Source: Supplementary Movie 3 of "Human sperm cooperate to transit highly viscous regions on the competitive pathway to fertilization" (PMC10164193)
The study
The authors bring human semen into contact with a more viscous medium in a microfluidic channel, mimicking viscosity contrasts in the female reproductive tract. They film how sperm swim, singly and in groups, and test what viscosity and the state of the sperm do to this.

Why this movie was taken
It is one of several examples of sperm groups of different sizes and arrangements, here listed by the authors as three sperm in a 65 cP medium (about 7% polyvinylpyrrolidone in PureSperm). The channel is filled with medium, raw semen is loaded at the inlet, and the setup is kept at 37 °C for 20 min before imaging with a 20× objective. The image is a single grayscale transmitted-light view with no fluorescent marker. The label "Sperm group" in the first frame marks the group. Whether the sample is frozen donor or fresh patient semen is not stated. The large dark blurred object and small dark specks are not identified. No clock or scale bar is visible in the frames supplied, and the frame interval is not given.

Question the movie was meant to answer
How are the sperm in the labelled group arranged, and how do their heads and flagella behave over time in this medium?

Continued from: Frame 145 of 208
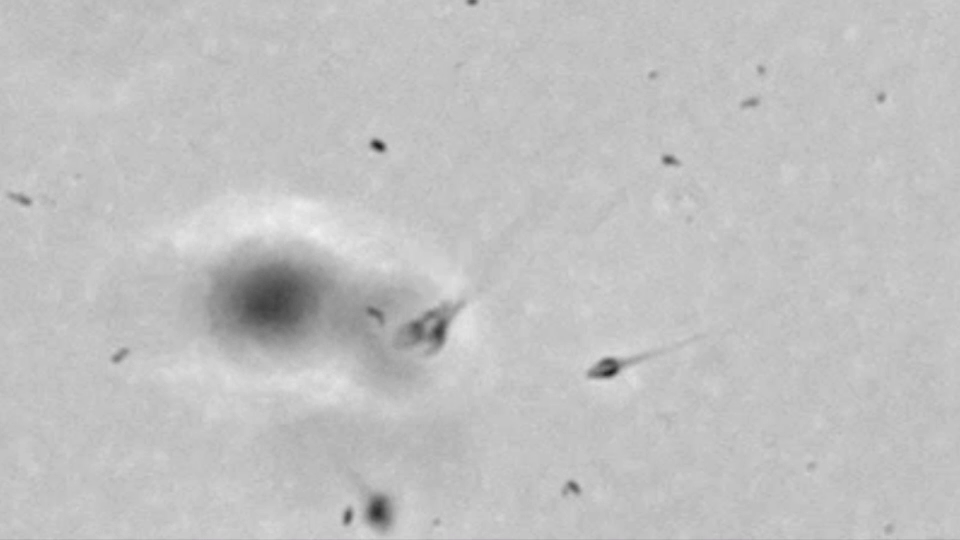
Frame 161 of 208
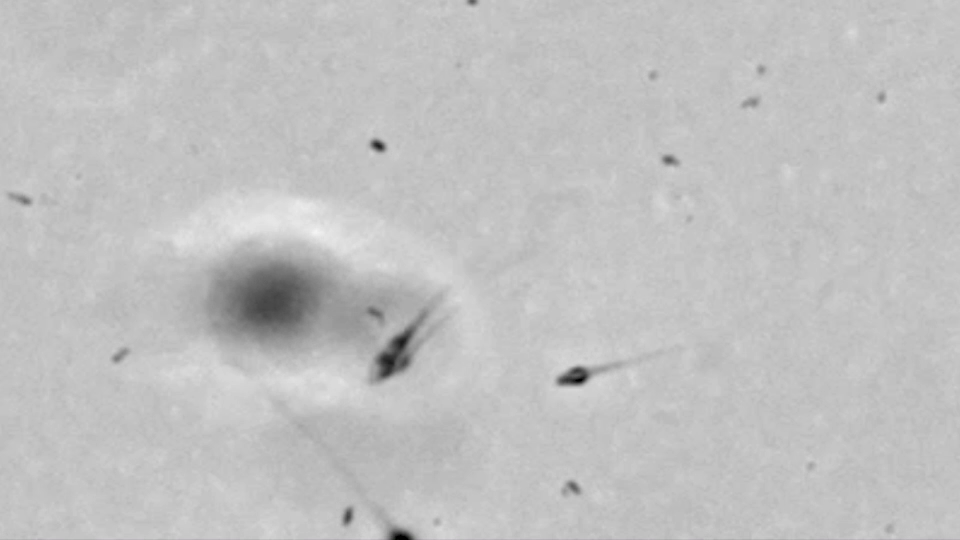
The group keeps swimming as one joined unit, and it has probably rolled about half a turn around its long axis. Its heads were narrow and dark, opened into a broad, pale cluster, and now narrow and darken again. When two stems reappear, the fainter one lies on the opposite side of the main stem from where it ran before the tails lined up, and it stays there. Focus changes alone would not swap the tails' sides, although tails crossing without rolling is not excluded. Staying joined through such a turn again points to a firm link at the heads.

The cluster briefly shows several pale patches divided by dark edges. This could include the authors' third head, but overlapping outlines of two heads remain possible. The two stems emerge from slightly different points with a clear gap. Farther back, faint strands alternate between steep and shallow courses, then largely fade, so distal bending continues but synchrony cannot be tested.

The single sperm changes little, its flagellum nearly straight. The sperm beside the large object comes back into focus with a long, almost straight tail as its head reaches the field edge. The group advances about half as far again as the single sperm, while the other sperm nearly keeps pace until the edge cuts off its head.

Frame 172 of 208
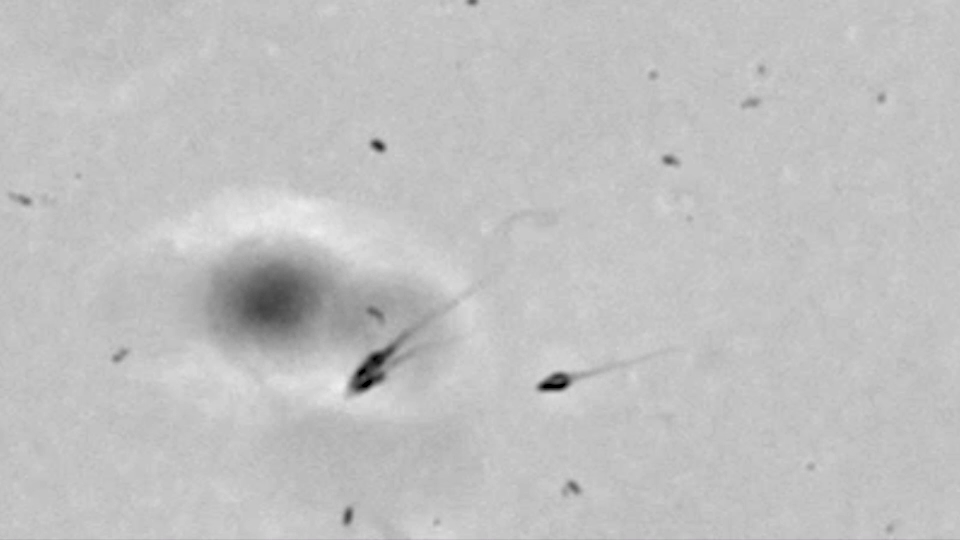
The group keeps swimming as one joined unit, and its main flagellum now shows the beat more completely. As the heads rock back and forth, the front of the tail bundle and its distal part lean opposite ways: when the stem is steep, the far strand is shallow, and then the reverse. This lag along the tail fits a bending wave passing from head to tip, though too few distinct images exist to follow one bend. At the end, this flagellum is traceable almost throughout, nearly straight in front with a double bend and hook near its tip.

The second stem at first tilts with the main one, and two faint distal strands briefly run parallel, so partial synchrony is possible. Shared head rocking could also tilt both stems, and the second later curves away. A side lobe persists beside the stacked heads, strengthening the case for a third sperm without settling it.

The group advances about a third farther than the single sperm; the other sperm swims out of the field, its tail trailing behind.

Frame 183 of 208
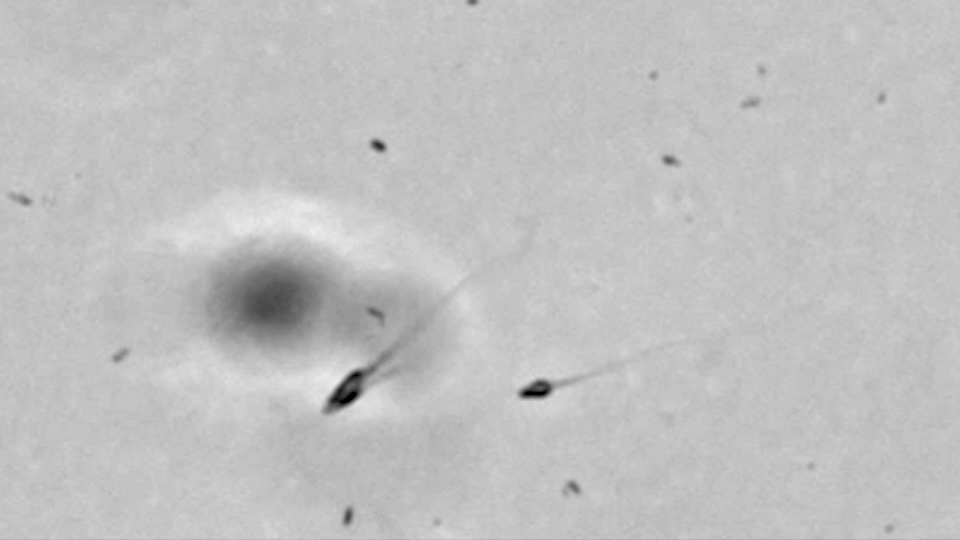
The group keeps swimming as one joined unit, and its main flagellum now repeats a recognisable series of shapes, as expected from a regular dynein-driven beat. Its hooked end straightens as the stem swings to a steeper course. The stem then turns shallow while the far strands become steep, the hook re-forms, and finally the stem steepens again. Only about three distinct images cover each apparent cycle. If the real beat is faster than this sampling, the order of shapes could mislead, so neither the beat frequency nor the direction in which the bend travels can be read from it.

The second stem stands clear when the main stem is shallow and becomes short and faint when it is steep. This recurring link could come from synchronised beating, but shared rocking or rolling of the heads would also produce it.

The side lobe merges into one narrow outline with a pale centre, so it no longer strengthens the case for a distinct third sperm; rolling may have hidden it. The single sperm keeps a nearly straight flagellum and an almost unchanged head, and advances somewhat less than the group.

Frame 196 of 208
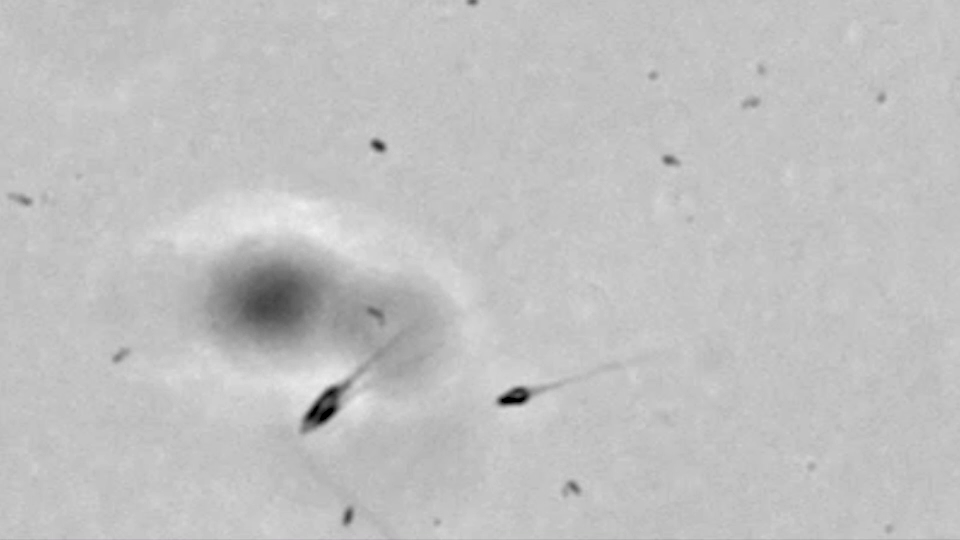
The group keeps swimming as one joined unit, and its two visible flagella now repeat their beat with the same relative timing. The main stem starts steep with a hooked far end, swings shallow while the distal strand turns steep, then returns through an intermediate pose to the hook and begins the series again. The second stem is short at the hook, long and clear when the main stem is shallow, and almost parallel to it in between, both times round. This favours a shared beat frequency with a stable lag, rather than identical bending, although sparse sampling hides the true frequency.

The heads hold an elongated outline with pale patches split by a dark edge, so rolling now explains the second stem's changes less well. Shared rocking could still link the tails, and a third sperm remains unresolved.

The group advances about a quarter farther than the single sperm, whose head and nearly straight flagellum change little. Ahead of the group, a faint filament becomes clearer where the other sperm swam out of the field. It is most likely that cell's long flagellum, still being drawn out behind a head already out of view.

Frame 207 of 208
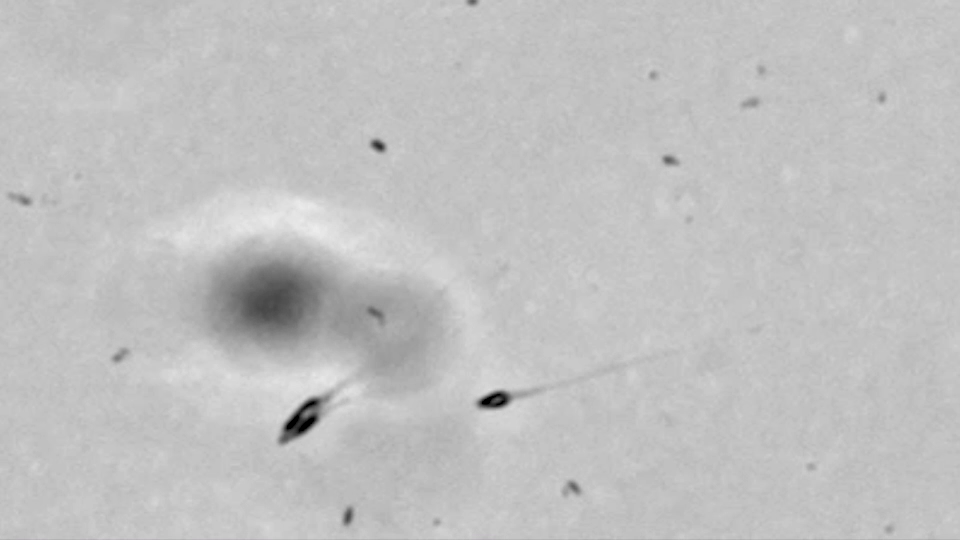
The group ends the clip still swimming as one joined unit, its main flagellum continuing the same series of shapes. The stem swings from steep to shallow, steepens as a faint, nearly horizontal far strand marks the hook, then turns shallow again. The second flagellum is longest and clearest when the main stem is shallow and short at the hook, which again favours a shared beat frequency with a lag. Shared head rocking remains an alternative.

The heads finish as two elongated, pale-centred profiles lying side by side, with a stem behind each. Joined heads with free tails are thus the best-supported arrangement for the two visible sperm, although the nature of the bond is not shown and the authors' third sperm is never distinct.

The single sperm's head keeps the same narrow, dark-rimmed outline with a pale centre, so it shows no sign of rolling here, while more of its almost straight tail comes into focus. It advances about four-fifths as far as the group, so this movie shows persistent cohesion more convincingly than faster swimming. The tail of the sperm that left the field shortens as that cell pulls it out of view.

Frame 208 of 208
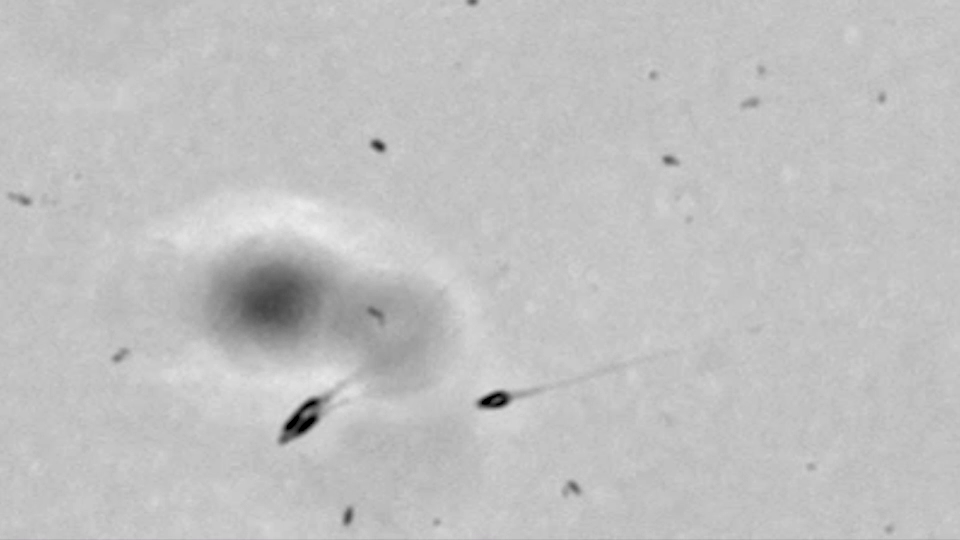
The sperm show no measurable change in this last step. The group's two side-by-side heads, the stems behind them and the single sperm's head and tail all match the previous image. Because every cell keeps exactly the same outline at once, this is probably a repeated image, like those seen throughout the clip, and gives no evidence that dynein-driven beating has paused or that the cells have stopped.

The conclusion therefore stands: at least two sperm stay joined at or near their heads while their flagella bend separately behind them, and the group keeps swimming and rocking without coming apart. Contact or adhesion at the heads would explain this best, but the bond itself is not visible. A shared beat frequency with a lag remains likely rather than proven, the authors' third sperm is never distinct, and a speed advantage over single cells is not established.

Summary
Each sperm swims by dynein-driven bending of its flagellum, pushing against a viscous medium in which drag dominates and inertia is negligible. Frames 1–57 hold the opening image, so their stillness says nothing about motility. By frame 62 all clear cells are swimming head first past stationary specks, and two of the single sperm later leave the field, their long tails trailing after them. The group's heads form a broad wedge until about frame 78, narrow at frames 94–123, broaden at frames 132–150, and narrow again from about frame 172, finishing as two profiles side by side. The fainter stem lies on one side of the main stem up to frame 129 and on the other from about frame 156. Together these changes suggest that the joined heads roll as one body through about half a turn. No head is seen to leave. Behind them, the flagella separate, line up and separate again, and bend most strongly toward their tips. From about frame 172 the main flagellum repeats a series of shapes, with the second in a fairly constant relation to it. Joined heads would let separate flagella push one unit. Across the moving section the group's net advance is about a third greater than the labelled single sperm's, but another single sperm nearly matched the group until it left.

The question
Partly answered. At least two sperm travel with their heads overlapping or touching, pointing the same way and staggered, while their flagella trail behind as separate strands (frames 116, 132, 161 and 208). The heads rock and probably roll together, and stay joined from frame 62 to the end. The flagella do not share one fixed bend: their shapes differ at the same moment (frames 123–132), and at frames 183–207 they favour a common beat frequency with a lag. The authors' third sperm is never distinct. Only about three distinct images cover each apparent beat, so the true frequency, the direction in which bends travel and the degree of synchrony cannot be established, and the nature of the head bond is not visible.

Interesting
1. The heads stay together although the flagella diverge (frames 116, 132, 161). This suggests mechanical contact or adhesion at the heads more than tail entanglement. I am moderately confident. High-resolution imaging of the head junction, with gentle shear or treatments that disrupt surface glycoproteins, would test it.

2. The group seems to roll more slowly than a single sperm. The labelled single sperm's head is edge-on near frames 78 and 118 and face-on near frames 86 and 130, about half a turn in 40–45 frames, then stays edge-on from about frame 160. The group takes roughly 80 frames from one broad view to the next. In bovine sperm, rolling lets a cell swim progressively even if its beat is asymmetric (PMC8387022), so joining heads could change how straight a unit swims. I am moderately confident that both roll, less so about the rates, since each covers only about one half-turn. Fast multi-plane or holographic imaging would test it.

3. The group gains on one single sperm but barely on another (about 6% farther over frames 60–153). Apparent speed benefits may reflect variation between cells. I am confident in the comparison, but it involves only two single cells. Tracking many groups and singles, and the same cells before and after joining or separating, would test it.

